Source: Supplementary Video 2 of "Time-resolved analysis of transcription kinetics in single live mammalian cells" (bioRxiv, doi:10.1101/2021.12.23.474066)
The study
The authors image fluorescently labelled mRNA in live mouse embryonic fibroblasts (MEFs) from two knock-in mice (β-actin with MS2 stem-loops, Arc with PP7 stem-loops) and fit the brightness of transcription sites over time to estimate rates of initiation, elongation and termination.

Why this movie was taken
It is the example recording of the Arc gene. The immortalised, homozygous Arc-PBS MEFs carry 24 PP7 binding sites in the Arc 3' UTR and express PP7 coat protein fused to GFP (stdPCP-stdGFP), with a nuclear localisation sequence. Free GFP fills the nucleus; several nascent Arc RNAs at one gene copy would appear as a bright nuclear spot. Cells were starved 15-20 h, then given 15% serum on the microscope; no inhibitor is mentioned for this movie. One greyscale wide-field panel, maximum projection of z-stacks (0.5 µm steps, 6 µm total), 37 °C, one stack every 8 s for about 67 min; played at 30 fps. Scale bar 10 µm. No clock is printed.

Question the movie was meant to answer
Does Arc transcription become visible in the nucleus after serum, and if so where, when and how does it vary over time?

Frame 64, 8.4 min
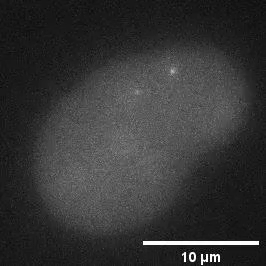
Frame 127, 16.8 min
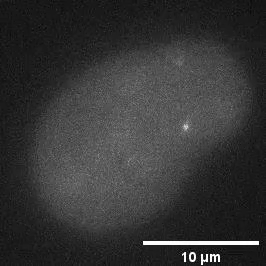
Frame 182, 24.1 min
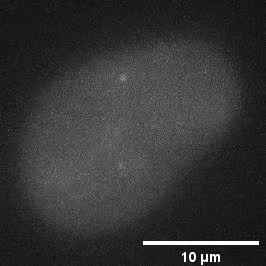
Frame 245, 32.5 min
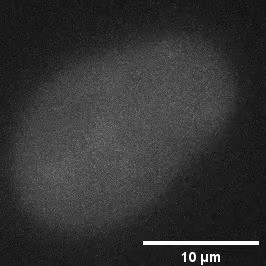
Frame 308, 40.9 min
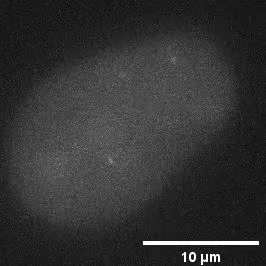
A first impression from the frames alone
Arc may return in a second nucleus-wide wave about 30 min after the first, so later bursts may not be purely local chance. Seen: the four copies first appear at about 5, 7, 9 and 13 min. Output thins to a trace at 33-35 min. All four then fire again within a similar 8 min window, with onsets near 35 (second), 36 (first), 40 (third) and 43 min (fourth). A smaller grouping follows, with the first copy at 54 min and the third at 58 min, and then silence from 63.3 min. The third and fourth copies come last in both waves. Inference: a shared oscillating input, such as repeated ERK or SRF/MRTF activity or feedback from newly made protein, could gate all copies, with local chance adding the minutes of spread. This differs from the notes' reading of one shared trigger followed by independent switching. Against it, the second and third copies at 18-27 min and the first at 27-33 min fire between the waves, and similar rank order in four copies is weak evidence. From memory of other work, repeated cycles of Arc transcription have been reported in stimulated neurons over longer times; whether fibroblasts have them is not known to me.

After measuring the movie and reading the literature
Arc's second group of bursts could be chance
In the one fibroblast nucleus filmed, all four copies of the Arc gene switched on after serum, went almost silent at about 34 minutes and all switched on again by 43 minutes, but four copies flickering independently would do this in roughly one nucleus in five to twelve, so it is not good evidence for a second nucleus-wide signal.

The test this idea needs, onset clustering across many serum-aligned cells with a reporter of the upstream signal, cannot be run: there is one Arc nucleus and no reporter. What can be said concerns that nucleus only.

Seen: all four Arc copies switch on after serum (4.8, 6.9, 8.9 and 12.4 min) and all four fire again with onsets at 34.8, 35.6, 39.6 and 42.0 min. Output corrected for bleaching falls to 3% of its peak at 33.7 min, recovers to 45% and ends near 64 min. The trough is not defocus or bleaching. Its depth depends on threshold: faint signal in copy 1 closes the all-off gap at the lowest threshold, and the gap is 0.7-2.3 min at higher ones, while the second onsets stay nearly fixed. The first reader's observation therefore holds.

Inferred, and not supported: a second nucleus-wide signal. Independent copies with the paper's or this cell's ON and OFF times give a gap followed by re-firing of all four within 8.2 min in 9-22% of simulated nuclei, and looser versions in 23-45%. After the first wave the traces are uncorrelated (r about -0.03 to -0.05, p 0.5-0.6), and three of four copies start a burst at 18-27 min, between the supposed waves. The repeated order of copies is a 1-in-6 event.

Several results go against a purely independent reading. The strict chance is not high, shuffled onsets after 24 min give p = 0.065 (0.25 from 18 min), and the power to find a shared gate with 8 min of spread is only 50%. I had also thought that the shared serum start would keep the copies in step, but removing it from the simulation changes nothing, so I do not offer a mechanism for the grouping beyond coincidence. A loose shared input remains possible, at about 15-18%.

The Actb movie cannot decide, because its nucleus leaves the frame. The source paper prints this cell as stills every 10 min (Fig 1d) and describes stochastic switching, without analysing agreement between copies in the parts opened. The nearest opened study, Egr1 in serum-stimulated MEFs (PMC13197786), reports the same kind of behaviour: four copies with distinct profiles, ON and OFF times of 7-8 min, and a population response that peaks once and declines. For two HIV-1 copies per cell, shared input appears only on averaging many cells (PMC13651875), which is what this question would need. What is left as new is the timing in one nucleus.

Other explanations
1. Second nucleus-wide activation (ERK, SRF/MRTF or feedback), about 18%. For: 4 of 4 copies re-fire within 7.2 min after output falls to 3% of peak; p = 0.065 in one chosen window; strict chance 9-22%. Against: no correlation after the first wave, 3 of 4 copies fire between the waves. Cause untested: no reporter or inhibitor in the movie.
2. A single decaying serum input that changes burst frequency or size, with local chance, about 8%. For: normalised second total is 45% of the first, near silence from 64 min. Against: copies 1 and 3 return to 0.93 of their own first peaks.
3. Artefact of focus, bleaching or tracking, about 2%: sharpness and nuclear GFP change smoothly and controls stay flat.
A refractory time at each copy is a variant of the best explanation and is not separable here.

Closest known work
Nearest opened: PMC13197786, Egr1-MPBS MEFs after 15% serum. Same: up to four copies with distinct temporal profiles, repeated ON/OFF cycles (ON 7-8, OFF 7 min). Its population activity peaks at 15-30 min then declines, with no second wave reported in the passages read. Different: gene. Left as new here: only the timing of four Arc copies in one nucleus.
- PMC8486535 (opened): review stating that Arc transcription cycles continue in cultured hippocampal neurons with PP7-tagged Arc after the stimulus is removed. Different cell and stimulus.
- PMC13651875 (opened in part): two HIV-1 copies per cell uncorrelated at rest, more correlated within cells after stimulation; individual traces are too variable to show activation clearly, whereas the mean of many cells does. Different gene.
- PMC3928820 (abstract only): Dictyostelium bursting entrained by an oscillating signal, with the signal measured.
- PMC4018493 (abstract only): MRTF-SRF dominates the fibroblast serum response.
- PMC3587639 (abstract only): immediate-early genes decode temporal MAPK patterns.

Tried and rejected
- Shared start as the reason for the regrouping: strict probability unchanged without it; dropped.
- Whole-movie circular shift: r = 0.15, p = 0.08 raw; r = 0.18, p = 0.04 ON/OFF. Not significant after restricting to 18, 24, 28 or (with a 63-min end) 30 min.
- Onset-span shuffle: p = 0.065 after 24 min, 0.25 from 18 min.
- Rank-order memory: p = 1/6.
- My earlier statement that at most three copies are ON together in the second group: threshold dependent.
- Defocus or bleaching as cause of the trough: rejected.
- Actb movie as a test: uninformative.

